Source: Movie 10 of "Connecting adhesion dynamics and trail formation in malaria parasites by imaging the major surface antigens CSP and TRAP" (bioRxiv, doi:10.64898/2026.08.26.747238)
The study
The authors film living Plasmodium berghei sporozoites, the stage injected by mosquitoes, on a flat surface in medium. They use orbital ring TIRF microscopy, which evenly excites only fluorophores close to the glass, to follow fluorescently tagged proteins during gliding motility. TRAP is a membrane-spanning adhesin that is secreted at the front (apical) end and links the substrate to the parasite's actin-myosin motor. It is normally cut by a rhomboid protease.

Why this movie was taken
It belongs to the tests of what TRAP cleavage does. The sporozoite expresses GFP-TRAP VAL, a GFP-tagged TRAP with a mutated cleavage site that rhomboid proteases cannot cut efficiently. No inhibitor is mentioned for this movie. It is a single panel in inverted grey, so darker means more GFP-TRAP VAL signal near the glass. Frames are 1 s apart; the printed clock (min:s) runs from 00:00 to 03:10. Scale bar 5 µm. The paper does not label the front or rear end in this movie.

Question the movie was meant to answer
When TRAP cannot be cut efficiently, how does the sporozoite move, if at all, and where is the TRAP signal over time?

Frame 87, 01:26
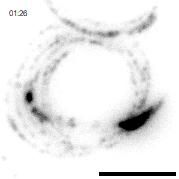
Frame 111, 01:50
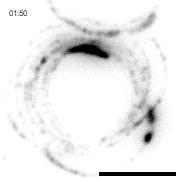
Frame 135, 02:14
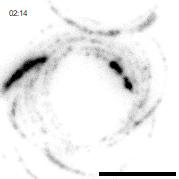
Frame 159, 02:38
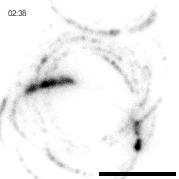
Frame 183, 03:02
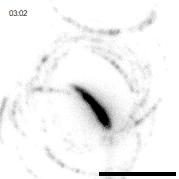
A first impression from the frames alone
Heaviest GFP-TRAP VAL deposits coincide with the front's footprint during stalls, not only with the rear's resting places. Seen: the straight streak present by 01:32-01:37 and kept to 03:10 has the place, slant and length of the front contact at 01:26, when the rear was held. The streak visible from 02:48 lies where the front landed and pulled at 02:38-02:42, and is strongest near that site. The arc present by 01:48 lies roughly one body length ahead of the bead left by the rear at 01:42, about where the front would have been during that near-stop. Known: TRAP is secreted apically and binds the substrate. Inference: when the front pulls against a held rear, secreted TRAP may stay longer in one place or be torn off under load, leaving a stall imprint. Most notes tied shedding to rear release; this would put much of it at the front. The rear later crosses the same places, sometimes slowly, so it could have laid down some or all of the signal.

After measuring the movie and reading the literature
Malaria parasite's trail starts under its front
In one malaria sporozoite whose adhesive protein TRAP is hard to cut, five of six trail patches tested could already be seen after the front had left and before the bright rear spot came, which fits the paper's own model; whether a lingering front makes a patch heavier is not settled.

A gliding sporozoite pulls itself forward on TRAP, secreted at its front. In one cell with poorly cleavable TRAP, the first reader saw prominent patches on the glass where the front had sat during stalls, and asked whether the front, and not only the rear, writes the trail. Force, tearing and cleaved-versus-membrane origin could not be tested: there is one label and one VAL movie.

All three named patches are real and stable. Each starts at background, brightens under the front, dips when it leaves, brightens under the rear spot and settles. In the dip the final deposit is already drawn: at five of six sites the correlation is 0.87-0.94. The sixth failed, in a frame where the rear spot had already arrived. The signal later falls to 51-69% of the gap value. So the refuting condition, background until the rear crosses, is not met, although body light raises the gap values.

The title claims more than this. The three sites rank 4, 13 and 22 among 487 path points; the heaviest is a bead where front and rear both rested. The front stayed below 0.5 um/s on only one of the three.

Does front dwell matter? Three places with a brief front visit and a long rear-spot hold kept 23-33; four with a longer front visit kept 51-128, but I chose these seven. Along the path the median is 6 where both passed quickly, 27 with only the rear lingering, 20 with only the front, 76 with both. Against a front rule, 14 of the 25 heaviest points had short front dwell, and rear-spot dwell predicts better (0.52 against 0.31). If the true rear lies 2-3 um behind the spot, which the authors think is probably ER, the order reverses; that offset was not measured. A shared cause, such as sticky glass, remains open.

The paper already shows, in cleavable GFP-TRAP, sites that arise at the front, stay put and become trail (Fig 4C,D, S6). It does not analyse this in VAL or plot deposit against front dwell. Its Fig 6 examples speak against a general dwell rule. In Movies 6, 7 and 13 a looser plateau measure and dwell both relate positively to deposit, but the gap test was not run there. Ejigiri 2012 described sticking at the rear each body length.

Verdict: the front imprint is seen in this cell and is essentially known; dwell dependence is an unsettled single-cell lead.

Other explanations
1. Rear lays the deposit down. For: rear-spot dwell predicts deposit better than front dwell if the spot marks the rear (0.52 vs 0.31). Against: imprint before the spot arrives, 5 of 6 sites; an 8-frame hold left 28. About 15% as sole source; rear release very likely affects how much remains.
2. Shared cause: sticky glass or strong adhesion slows front and rear and raises the deposit. Front and rear dwell correlate (rho 0.2-0.35). Not excluded; about 40% as main reason for the dwell relation.
3. Body light or front glare mimics the gap imprint. Against: layout matches the later cell-free deposit. Can inflate gap values; about 10% as full explanation.
4. The rear spot is not the rear tip. The paper calls it probably ER and draws it ahead of the rear end. Rear dwell is then uncertain; with a 2-3 um offset its effect disappears and the front's stays. The true offset in this cell is unmeasured.
5. A stalled front under load tears off TRAP. Untested; signal falls at the rear, not gained. Under 15%.
6. Newer deposits only look heavier because older ones bleached. Real for impressions by eye; does not explain contrasts measured just after each pass.

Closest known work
Nearest: the source preprint (opened) - same front-made, static site that becomes trail, in cleavable GFP-TRAP with and without TLCK. Left as new: the imprint in one VAL cell, and an unresolved link with front dwell.
Nearest other paper: PMC3406075 (Ejigiri 2012; passages opened) - TRAP rhomboid-site mutants move one body length, stick at the posterior end, release, repeat; surface TRAP accumulates; trails stained. No live TRAP, front footprint or dwell.
PMC12583564 (2025; passages opened) - sites develop slowly, then fast movement over them; TRAP trails by staining. No deposit-dwell test.
PMC12884444 (search opening only): force, not deposits. PMC2858701 (search opening only): adhesin shedding in Toxoplasma.

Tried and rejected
First pixelwise table with loose masks gave negative deposits for rear-only pixels (contaminated baselines, front halo) and only 0.10 for front dwell; replaced by core masks and a path-based test. Sixth imprint site: failed, and its frame was not a clean gap; not rerun. Retention of 51-69% in VAL against the paper's loss of about 65% not pressed: one frame, clipped display, different method. Front tear-off: no support. Tracks were assigned by hand, some centroids estimated by eye; the seven contrast sites were chosen after seeing the data. Intervals for other movies were misread in the first submission and are corrected. Movies 8, 9 and the CSP and actin movies not opened (limit five).

